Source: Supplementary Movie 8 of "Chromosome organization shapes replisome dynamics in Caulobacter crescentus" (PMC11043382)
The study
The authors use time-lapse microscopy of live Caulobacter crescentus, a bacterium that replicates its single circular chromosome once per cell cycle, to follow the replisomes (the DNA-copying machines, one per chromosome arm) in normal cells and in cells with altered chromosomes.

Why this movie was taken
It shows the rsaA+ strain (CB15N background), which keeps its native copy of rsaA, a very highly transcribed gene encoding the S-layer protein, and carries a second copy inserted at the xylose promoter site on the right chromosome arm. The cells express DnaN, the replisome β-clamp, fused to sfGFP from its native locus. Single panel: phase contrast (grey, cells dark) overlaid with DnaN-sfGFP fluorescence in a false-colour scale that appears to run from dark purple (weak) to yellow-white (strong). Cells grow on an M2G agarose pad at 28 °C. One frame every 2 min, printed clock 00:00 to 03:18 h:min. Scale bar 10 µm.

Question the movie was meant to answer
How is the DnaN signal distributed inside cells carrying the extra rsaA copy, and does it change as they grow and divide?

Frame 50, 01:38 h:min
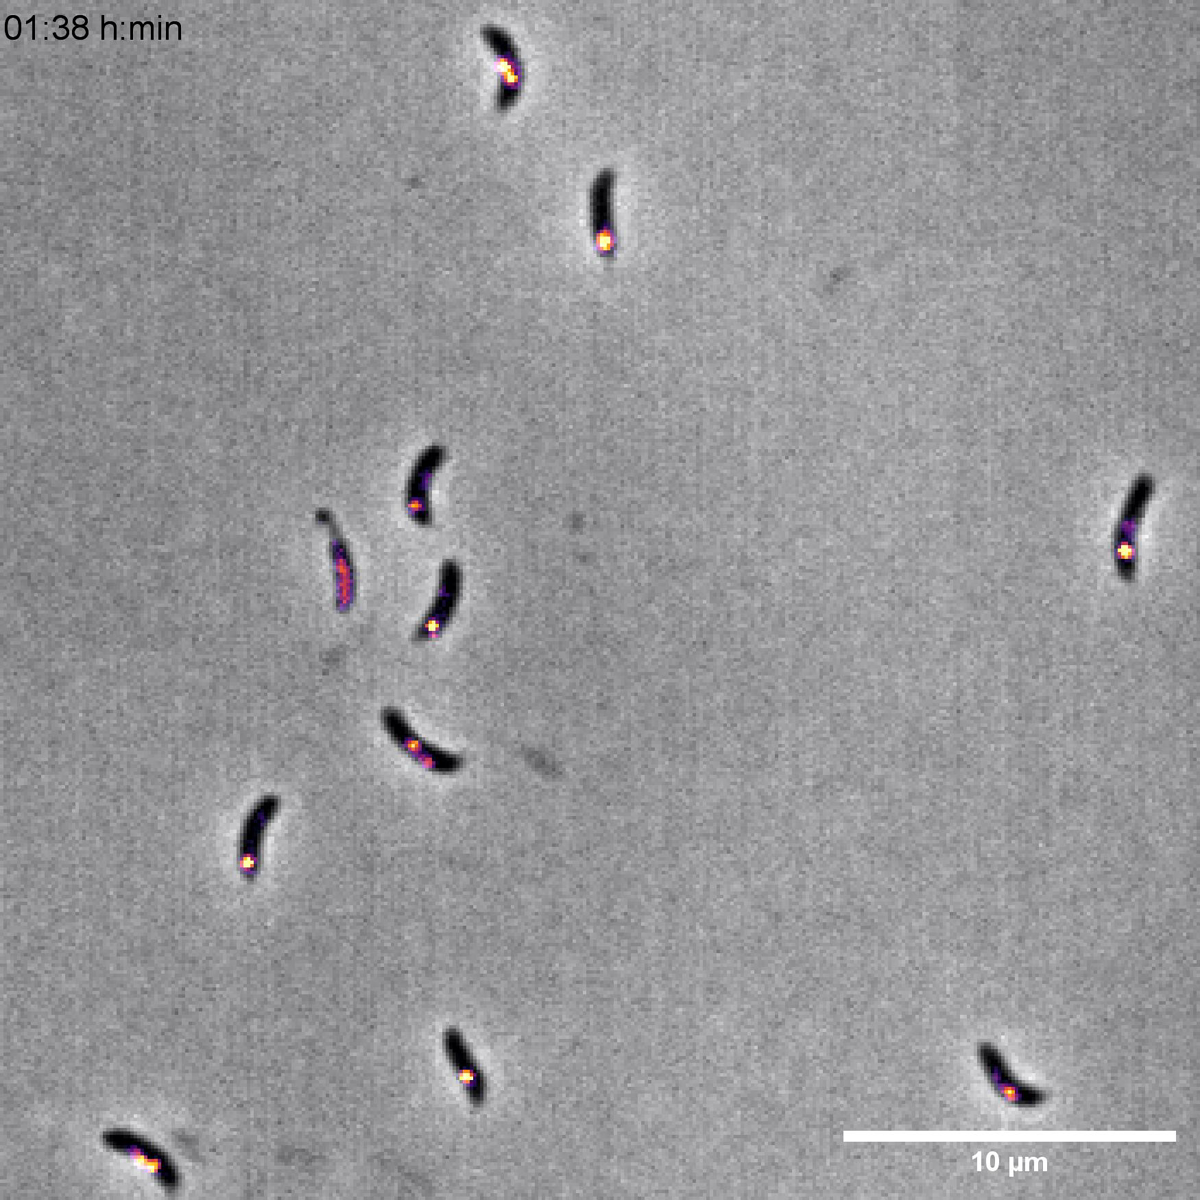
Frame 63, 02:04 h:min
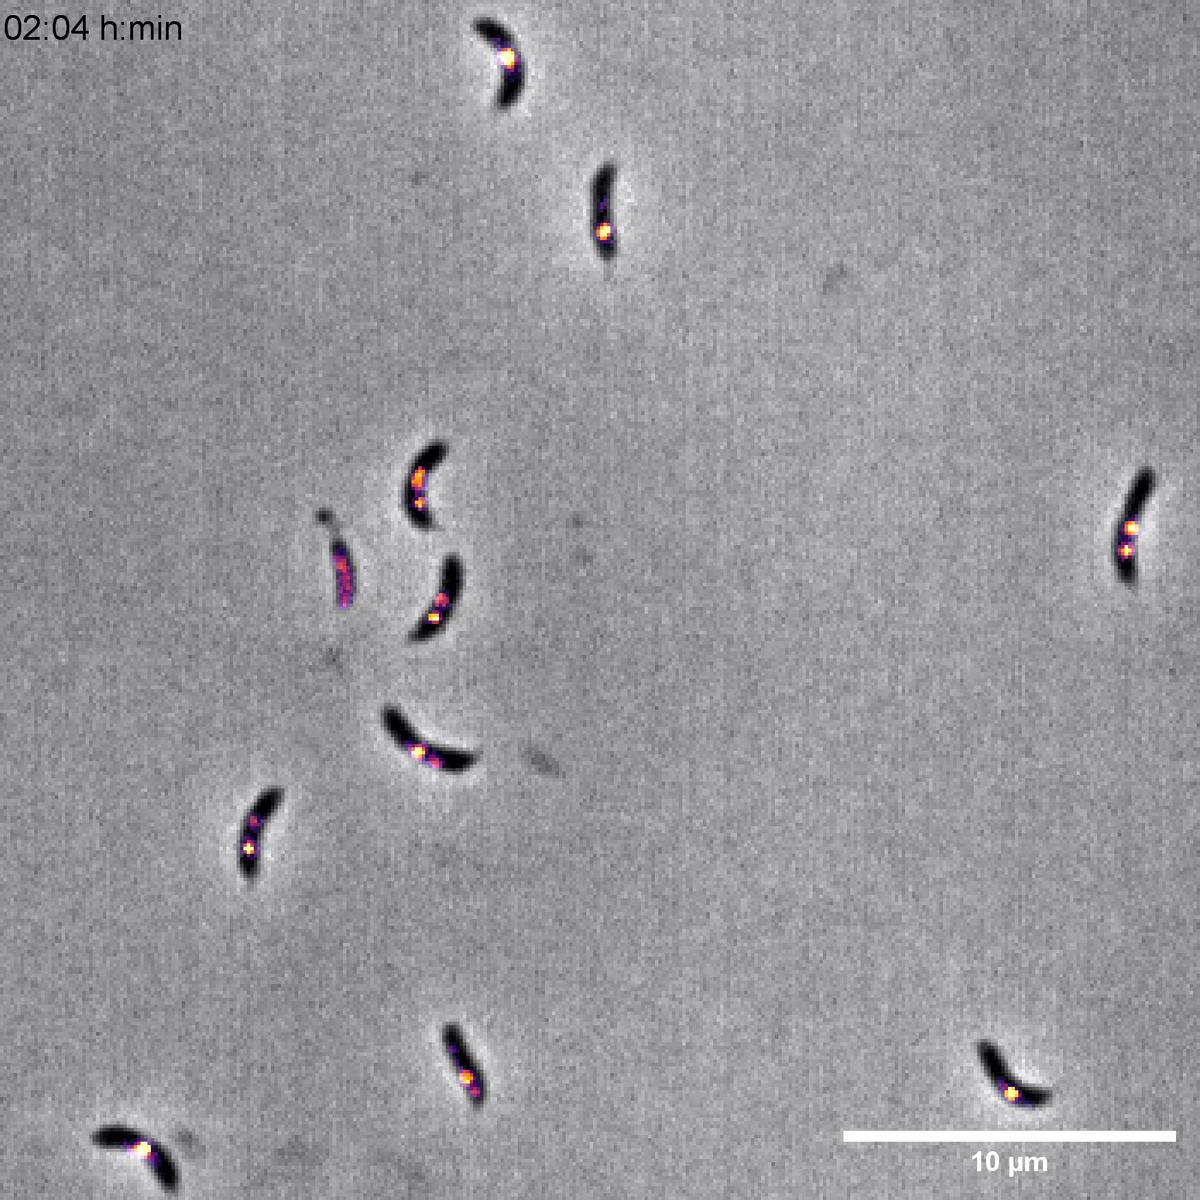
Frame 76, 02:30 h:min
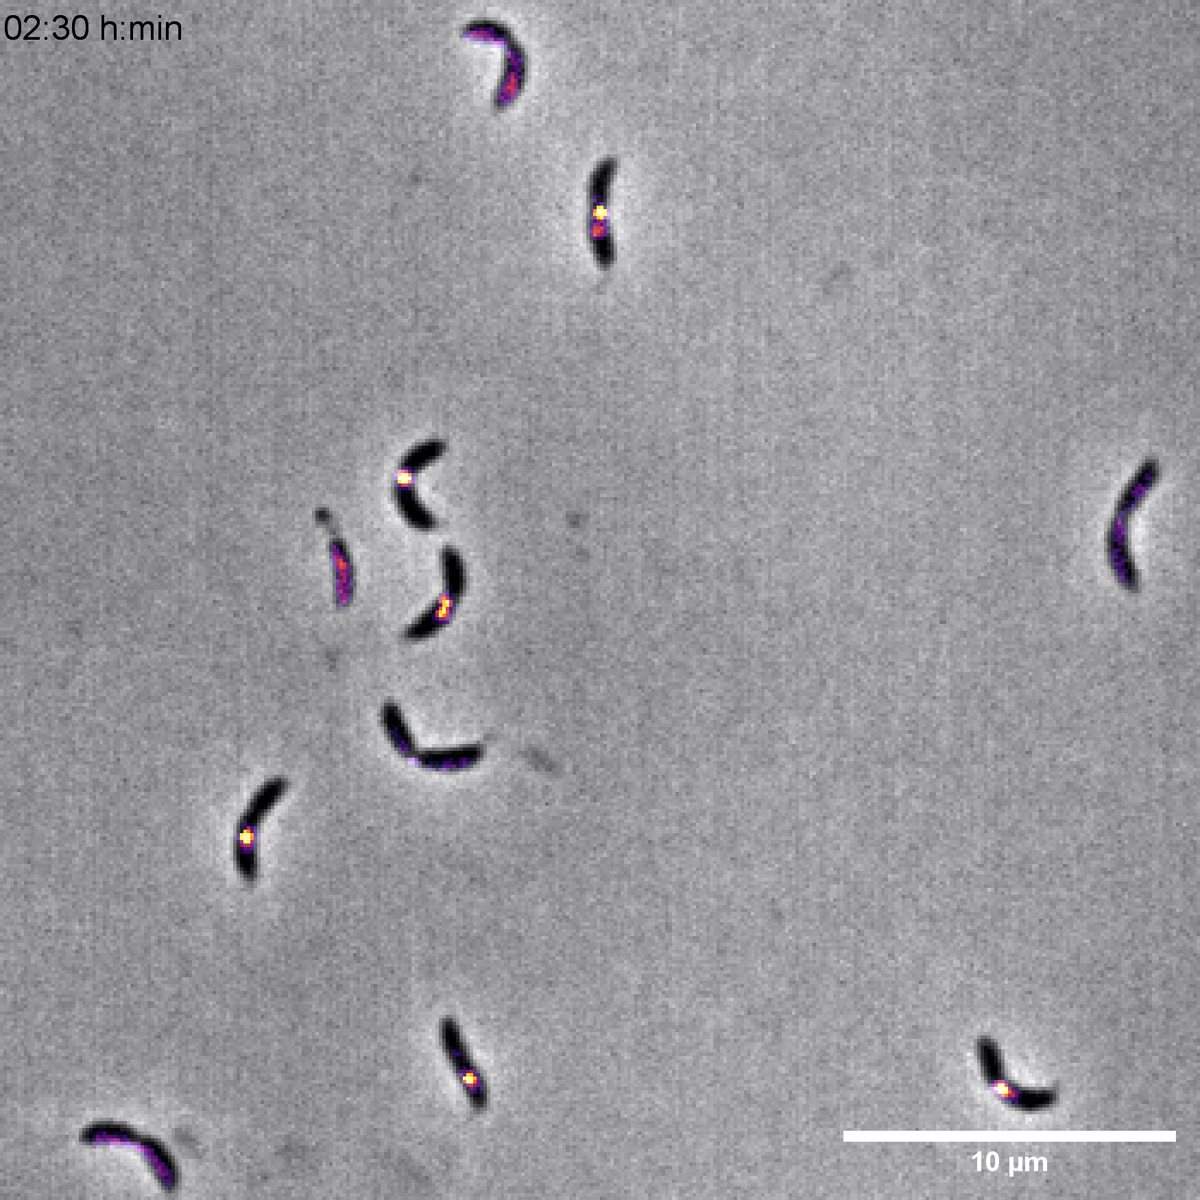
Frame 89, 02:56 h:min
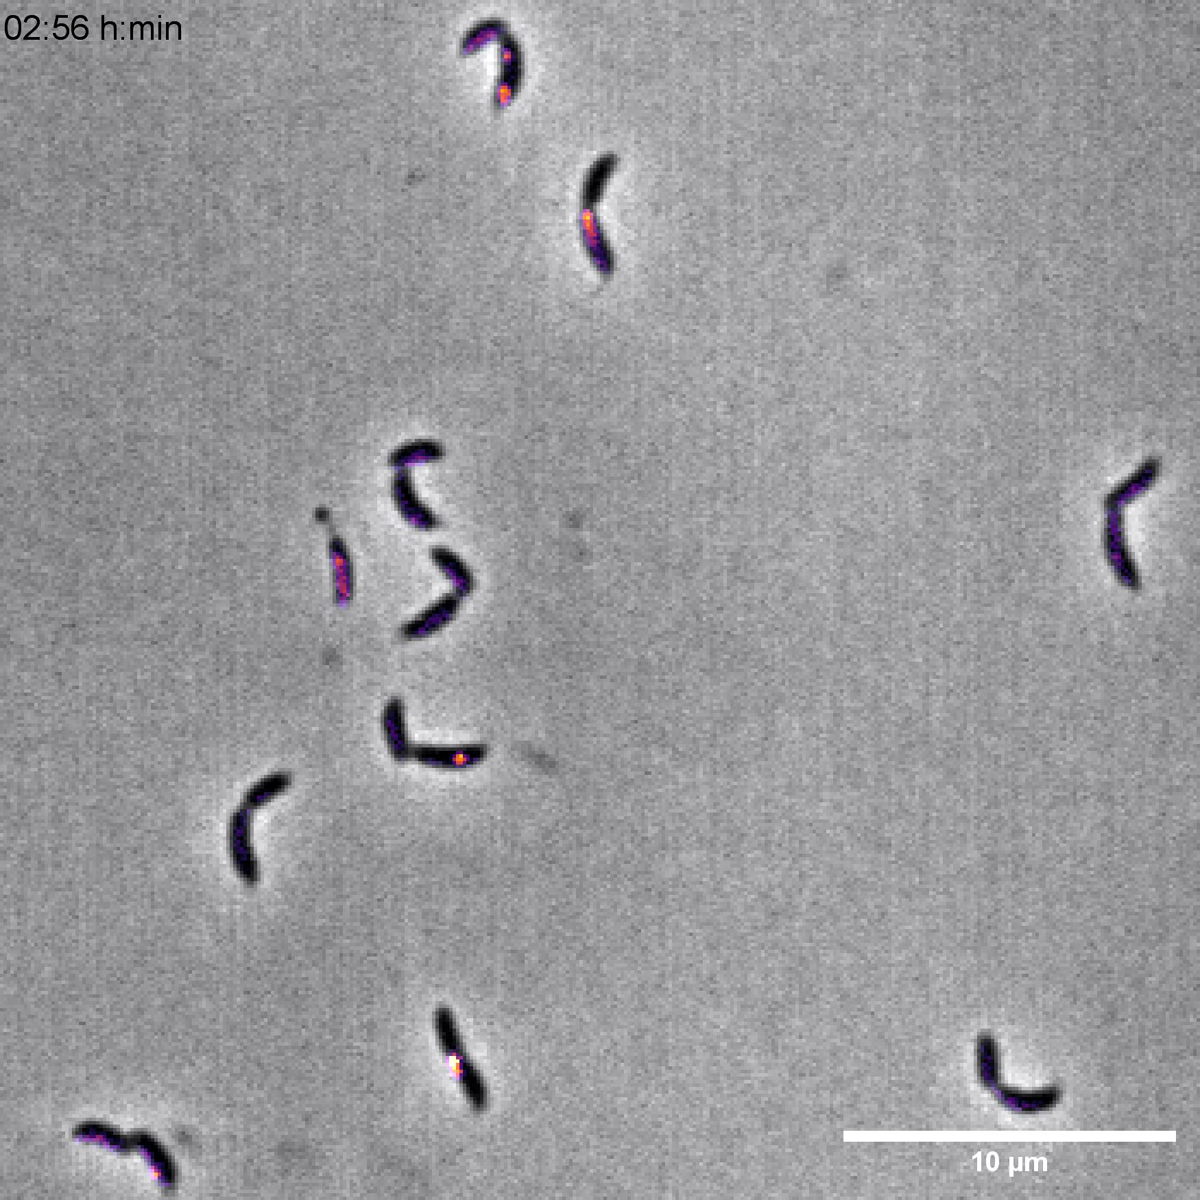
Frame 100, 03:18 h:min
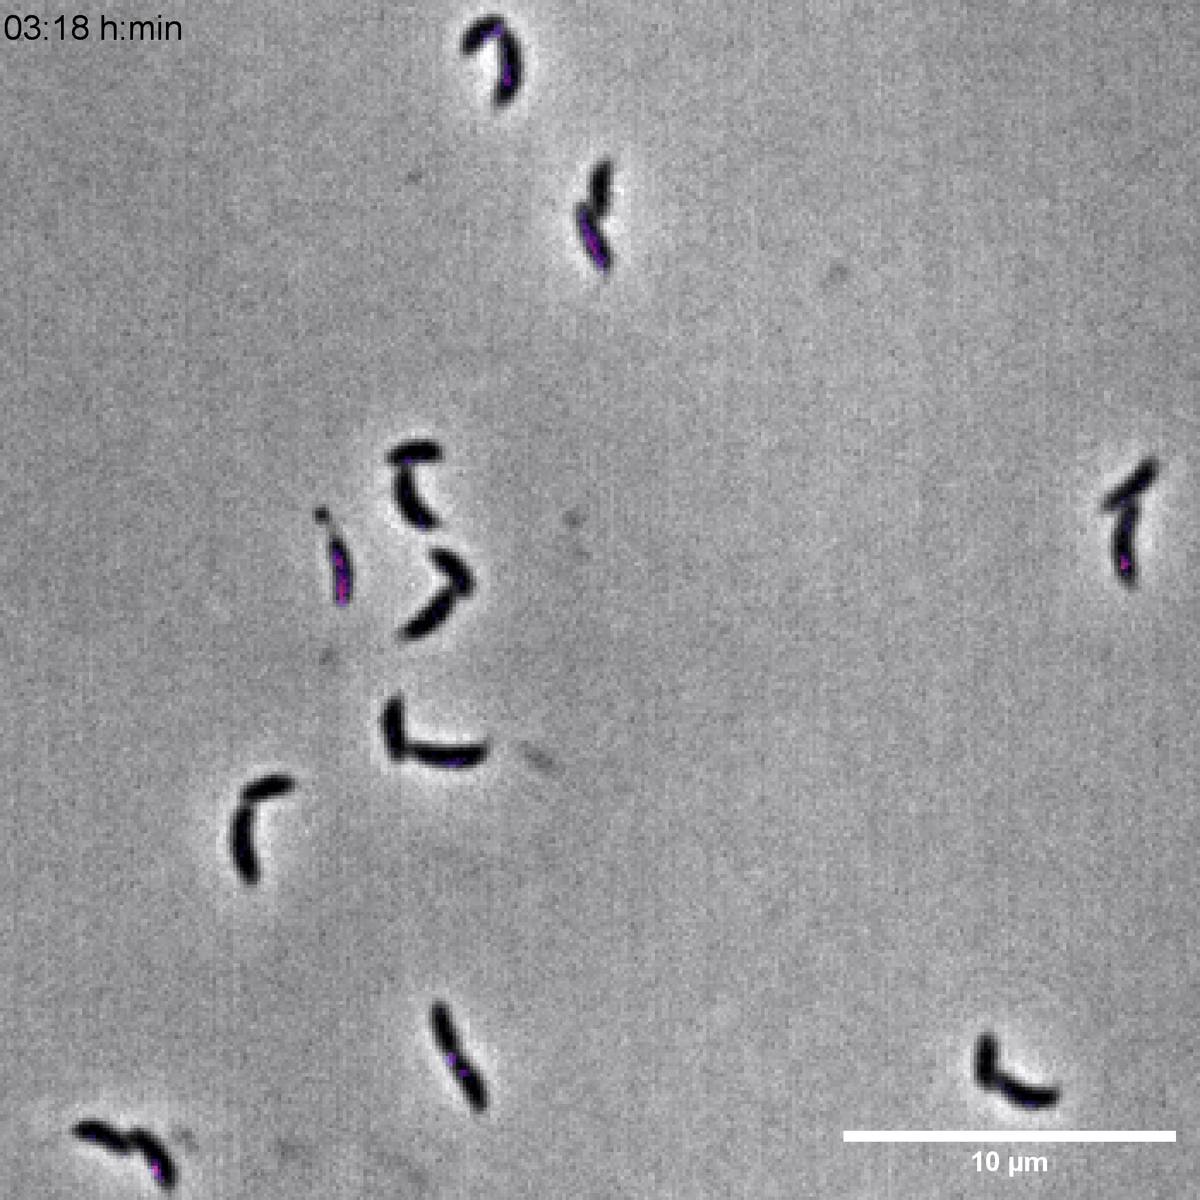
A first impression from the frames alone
Clamp is released into only one future daughter, the half that held the original initiation pole. Paired foci merged by 02:50. At 02:56 clamp spread through the lower half only and stayed there to 03:18 while the halves pivoted. The lower half contains the pole where DnaN sat early in replication, so it is probably the stalked daughter. This suggests that the cytoplasm sealed before the last clamps were unloaded, and that the swarmer daughter was left with little DnaN. If forks finished inside a sealed compartment, terminus DNA of the other sister may have had to cross the closing septum. In the central cluster cell, by contrast, the clamp reached both halves at 02:20 despite a visible bend, so the order of sealing and unloading varies between cells.

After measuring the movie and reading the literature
Copying-machine clamps sometimes end in one daughter
In 7 of 47 observed Caulobacter divisions nearly all the visible DNA-copying clamp protein spread through only one of the two future daughter cells, probably because the halves had already sealed from each other, although no marker of sealing was imaged.

No marker of sealing, terminus or FtsK was imaged, so why the clamp stays on one side is inferred; what is seen is where it goes.

When Caulobacter finishes copying its chromosome, the clamp DnaN leaves the DNA near the division site and becomes diffuse. Whether it reaches both future daughters should depend on whether their cytoplasm is still joined. The reader's cell is real: its foci merged by 02:50, and at 02:56 DnaN spread through the lower half alone and stayed there to the end, with the upper half below the displayed range. The total did not fall on spreading. Replication began on that side, where a faint stalk-like line also lies, so it is probably the stalked daughter. The other eight completed releases reached both halves, including the cluster cell at 02:20.

One-sided release is not peculiar to the extra rsaA copy: 1/9 here, 1/10 in WT, 3/12 in delta-rsaA, 2/9 in delta-smc and 0/7 in flip1-5, in all 7 of 47, with a few intermediates. Ordinary WT cells filled both halves within a frame or two; the seven stayed strongly one-sided. The WT example received about twice the usual concentration, and its half began to fill while the focus was still bright. That direct sequence is measured in one of seven. In ordinary cells sealing shows later, as one half alone empties at the next initiation. Sealing before final unloading is therefore the best reading; slow exchange through a narrow neck, supported by the intermediates, is the main rival.

Two further parts of the interpretation change. The recipient is not always the stalked side: four likely stalked, two opposite, one unassigned. And a poor daughter is not always without a focus: WT 5's depleted half formed a stable one at index 48-101 against 137-232 in six ordinary re-initiations; delta-smc 6 is a weaker example. Cell 2's poor half showed none within 20 min. Terminus DNA crossing the septum is untested, and late clamp release does not prove unfinished forks.

The source paper describes merging and a diffuse signal but, in the text, captions and figures opened, not its partition. Supplementary Figs 26-29 could not be displayed. The nearest opened paper, PMC5293282, reports that midcell DnaN foci never outlast E. coli division. Searches found no report of one-sided clamp inheritance. Sealing before separation in Caulobacter is, from memory, known; the new part is that clamp release can apparently come after it in some cells.

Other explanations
1) Open but very narrow neck, slow exchange (0.15). For: the intermediate and transient cases. Against: no measurable transfer in cell 2 for about 20 min; ordinary cells equalise in one to a few frames.
2) Clamps remain bound to one sister nucleoid (0.07). For: E. coli clamps unload slowly; FRAP absent here. Against: signal fills the half evenly, and ordinary cells fill both halves at once.
3) Display floor, bleaching or focus artefact alone (0.03). Against: same-frame neighbours show both halves; cell 2's total does not fall at release; WT 5's depleted half is visible but dim. For: the floor hides any low level in cell 2's upper half.
4) Extra rsaA copy as cause: not supported. 1/9 in rsaA+, 1/10 in WT, 3/12 without rsaA; numbers too small to compare rates.
5) Terminus DNA crossing the closing septum: untested. WT 5's last focus moved from the septum into one half before dispersing, suggestive in one cell. Late clamp release also need not mean unfinished forks.

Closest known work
Nearest opened: PMC5293282 (passages): DnaN time lapse in E. coli and B. subtilis; foci vanish at termination, and a midcell focus never persisted through E. coli division. Same reporter idea; differs in species and has no half-by-half partition in the passages read. PMC11043382 (source): same movies, merging and disassembly, no partition. PMC3836487 (passages): Caulobacter replisome parts diffuse when not replicating; no sealing order. PMC11474046 (passages): slow-growth G1-like phase in stalked progeny beginning before separation; no clamp partition.
Abstract openings only: PMC4284645 (slow clamp unloading, E. coli), PMC5607218 (FtsEX and inner-membrane fusion), PMC7188993 (Z-ring and ter), PMC5638614 (E. coli recB terminus loss in one daughter).
Memory only, not opened: Judd 2003 (Caulobacter cytoplasm seals before cells separate); Jensen 2006 (replication end and division).
Left as new: the 7/47 one-sided clamp inheritance and, tentatively, a dim next focus in the poor daughter.

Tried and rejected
Bleaching/display as sole cause: rejected. Unusually long replication in cell 2: rejected. rsaA+ needed: rejected (WT 1/10, delta-rsaA 3/12). Original initiation-pole half always the recipient: contradicted by WT 5 and delta-rsaA 2. Clamp-poor daughter always blocked: not supported. My first wording that several cells showed diffuse filling before the focus was lost was narrowed to WT 5 after measuring. A/B pole labels are arbitrary, and initiation side was not called automatically in some delta-rsaA and delta-smc cells; I read kymographs and montages. Depleted-half maxima in delta-rsaA 2, 7, 15 and delta-smc 2 are contaminated by the touching bright half and were not used. Release events were picked by eye from kymographs of trackable cells, so 7/47 is not an unbiased rate; overlapping, edge or lost cells were left out.

